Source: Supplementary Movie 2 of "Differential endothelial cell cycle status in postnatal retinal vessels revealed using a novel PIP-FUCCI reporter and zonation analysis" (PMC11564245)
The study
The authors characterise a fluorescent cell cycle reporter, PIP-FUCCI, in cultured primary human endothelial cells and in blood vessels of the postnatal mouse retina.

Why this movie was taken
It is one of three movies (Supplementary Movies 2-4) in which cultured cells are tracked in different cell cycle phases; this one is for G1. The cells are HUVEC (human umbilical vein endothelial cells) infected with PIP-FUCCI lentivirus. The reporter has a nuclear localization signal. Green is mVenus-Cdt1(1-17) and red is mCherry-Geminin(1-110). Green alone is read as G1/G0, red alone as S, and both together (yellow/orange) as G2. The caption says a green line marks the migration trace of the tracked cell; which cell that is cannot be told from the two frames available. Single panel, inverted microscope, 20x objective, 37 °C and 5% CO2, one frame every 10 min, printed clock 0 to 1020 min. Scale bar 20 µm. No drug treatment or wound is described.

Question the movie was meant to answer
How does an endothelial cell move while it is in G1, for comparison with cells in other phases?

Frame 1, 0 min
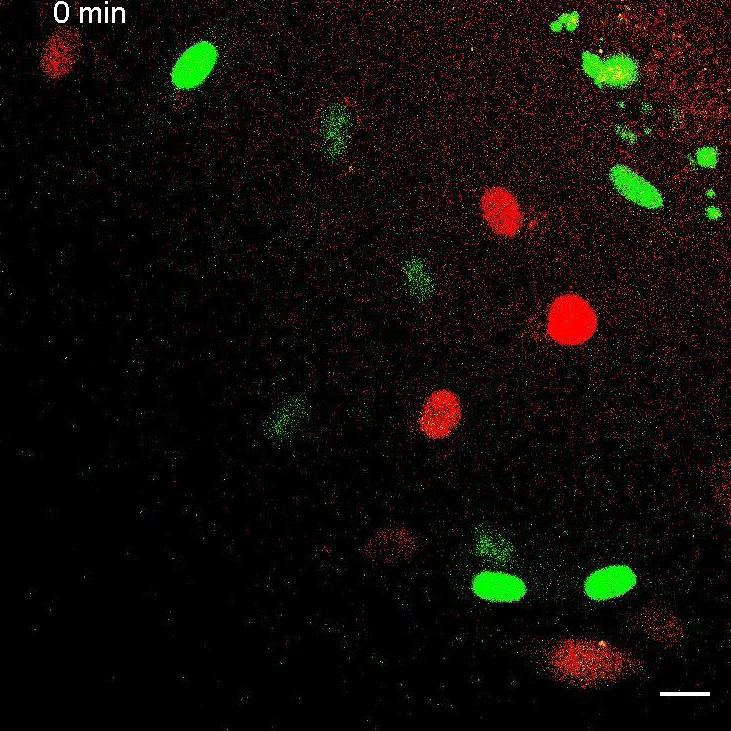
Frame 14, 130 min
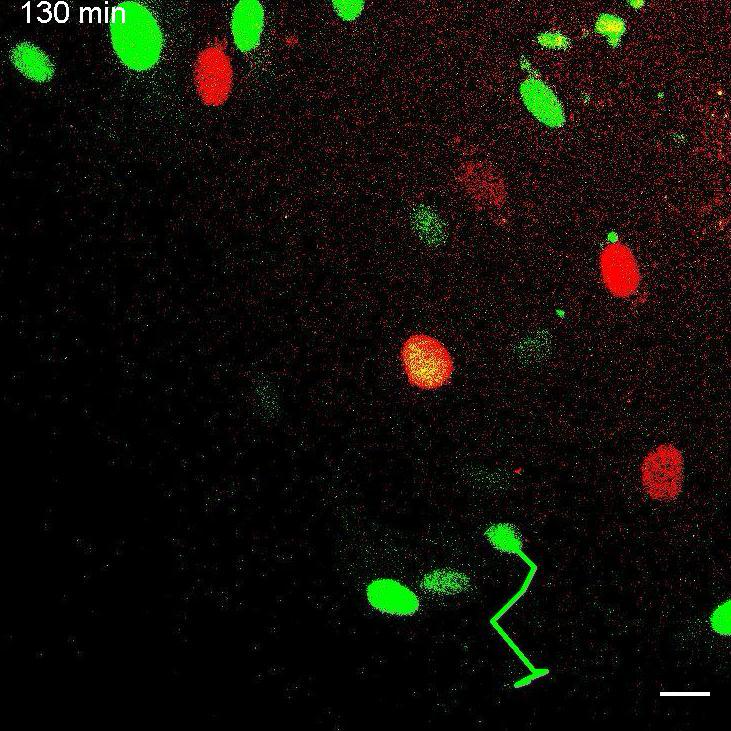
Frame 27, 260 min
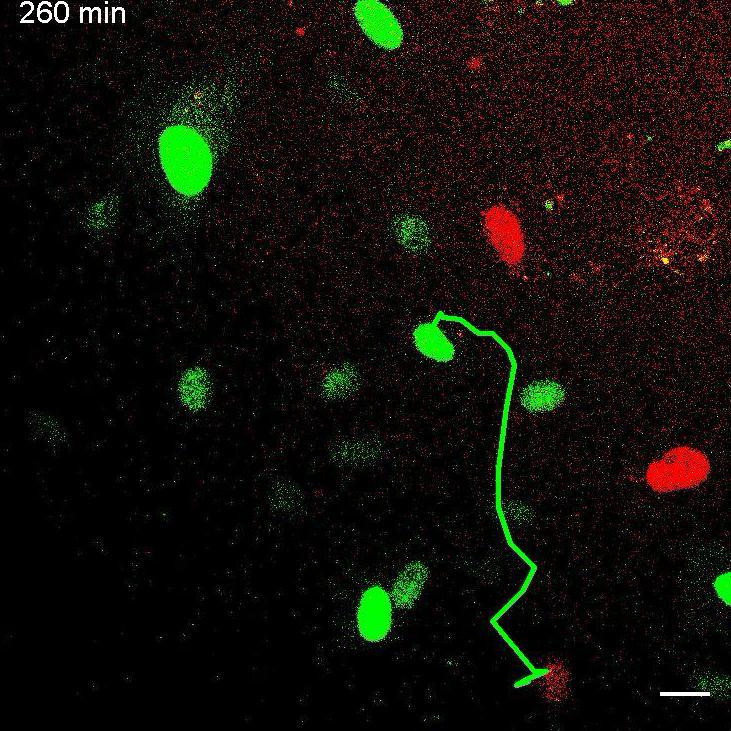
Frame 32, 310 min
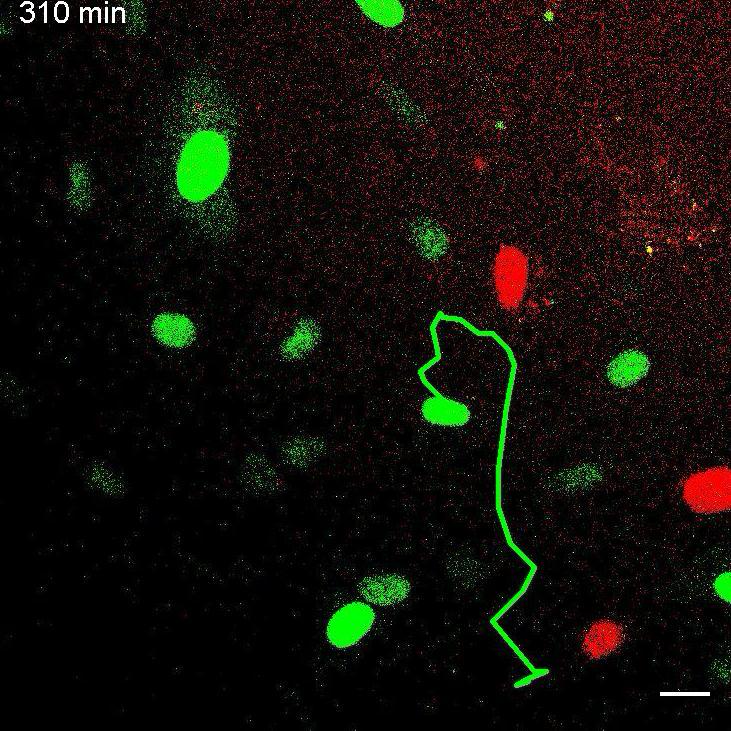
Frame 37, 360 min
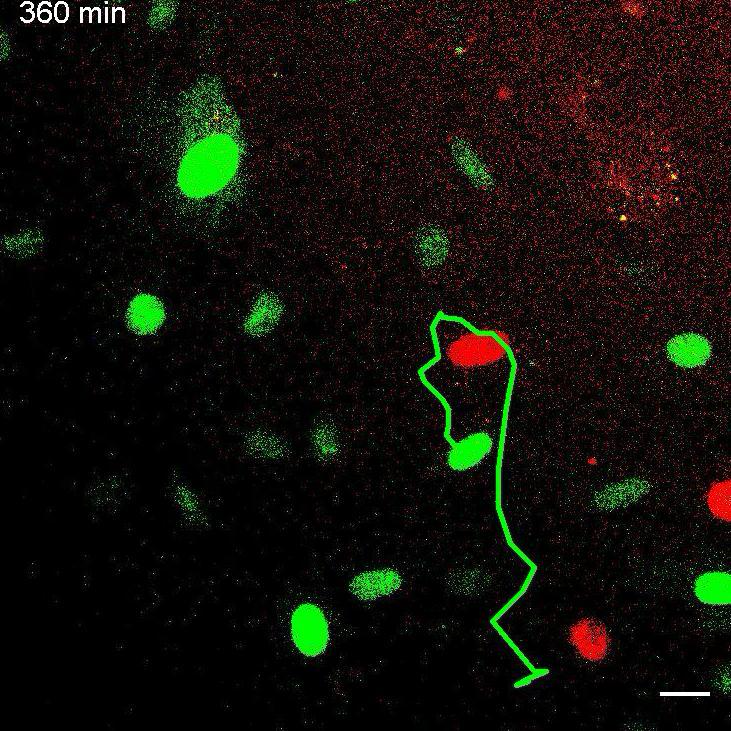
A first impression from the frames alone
Cdt1 return before mitosis ranges from strong to undetectable, so Geminin-only nuclei include G2 cells. Seen: one cell becomes clearly double-positive about 60-90 min before dividing. Others carry only sparse Cdt1, and the cell dividing at 230 min shows none detectable. Known: Cdt1(1-17) should reaccumulate once replication ends. Inference: either mVenus recovery is too slow or weak in some cells, or some G2 phases are very short. If speeds are assigned by phase from this reporter, late G2 cells would be counted as S.

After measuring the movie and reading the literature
Green G2 signal is faint in some cells
In nine dividing blood-vessel cells followed with a two-colour cell-cycle reporter, the green colour that should return before division came back anywhere from strongly to almost not at all (one cell), so a cell about to divide can still look as if it is copying its DNA.

What would settle the cause could not be done: there is no PCNA or DNA marker, no raw image, and only one cell whose own G1 and G2 green could be compared. The observation itself is sound.

The reporter should turn green again once DNA copying ends. Nine mitoses were followed to the moment Geminin spills from the nucleus, six in this movie and three in the others. Green recovery was clear in eight and close to none in one; four of the nine were weak. In this movie the last nuclear values were 67, 31, 24, 8, 4 and 3 on a baseline near zero. The cells dividing near 460 and 670 min, listed as sparse, are plainly positive. Only the 230-min cell shows almost nothing, with a slight late rise (p=0.017) that its hazy background makes uncertain.

The likeliest account is gradual build-up cut short by mitosis, with production differing between cells and a harsh display hiding the low end. Several measurements limit this. The 670-min cell had an ordinary G1 level (68-85) but reached only 24 before dividing, so low production is not its explanation. Daughters of the 450- and 670-min cells overlap in brightness, and a Movie 3 mother that reached only 9 gave a daughter almost as bright as those of the 670-min cell. Production therefore cannot be ranked from daughters. Green was first detected later in the weak cells (20-40 min before breakdown in two, against 90-110 in the strong ones), which fits either a short G2 or a low signal.

The 230-min cell remains odd: its red was ordinary after breakdown, its green about ten times below the 670-min cell, and no daughters were found for 100 minutes. That search rests partly on the eye, because a drifting speck gave similar values. It is one cell.

Do red-only nuclei include G2 cells? In this one cell, yes for at least its last frame, because breakdown came within 10 minutes. How often, and for how long, was not tested. The migration conclusion is little affected, since S and G2 speeds do not differ.

The paper describes sharp transitions but plots green ramping through G2, with the first G2 frame in an apparently brightened inset. In the passages read it does not mention red-only mitoses. Other work describes rising G2 fluorescence and phase errors at low signal. What is left as new is a small measured spread, of modest interest.

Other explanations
1. Short G2 in the weak cells (B, E, perhaps F). For: onset is 20-40 min before NEB in B and E, against 90-110 in A, C, D; the Movie 3 dim cell's daughter catches up, as a time limit predicts. Against: a low signal also crosses threshold late; B's daughters stayed unfound for 100 min. Untested without PCNA. ~20% as the main cause.
2. Display clipping alone. For: harsh contrast, saturated red. Against: ~30-fold spread inside one movie at one apparent scaling. ~8%.
3. Low mVenus relative to mCherry or continuing Cdt1 destruction, in B only. For: dispersed red 138-149 in B vs 93-115 in D, with ~10x less green. Against: red haze adds to B's value; one cell. ~10%.
4. Focus or tracking error. Against: stable red masks and NEB seen directly. ~2%.

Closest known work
Nearest opened: PMC11564245 (source): same cells and reporter, gradual G2 rise plotted for one cell. Left as new: only the cell-to-cell spread at mitosis (9 cells) and one near-none cell.
PMC11219882 (opened by search terms): PIP-FUCCI in intestinal cells, 'increasing fluorescence in G2', phase scored by colour above background; same ramp, selected stable clones, no report of the weak case in the passages read.
PMC13079876 (opened in part): wrong phase calls at low signal or with bleed-through, includes PIP-FUCCI data; same kind of limitation.
PMC7473519 (opened in part): endogenous Cdt1 accumulates from late S to near G1 level by mitosis.
PMC13705591 (opened by search terms): other Fucci design, no matching passage.
Grant et al. 2018, the original reporter paper, did not come up and was not read, so absence from print is not claimed.

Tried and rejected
A rank order of mother peak and daughter brightness, used in my first draft, is withdrawn: C and D overlap and the Movie 3 dim cell does not fit. The automatic search for B's daughters returned maxima of 20-27 above background, in the range of C's and D's true daughters (16-26), so it does not by itself exclude them; most of these positions follow a bright speck seen before division (by eye), and no nucleus-shaped object was seen. Automatic onset for E and half-maximum lead for D were discarded (neighbour, trace line). Daughters of E and F were not reliably measurable. Red could not be normalised before NEB because it is saturated.

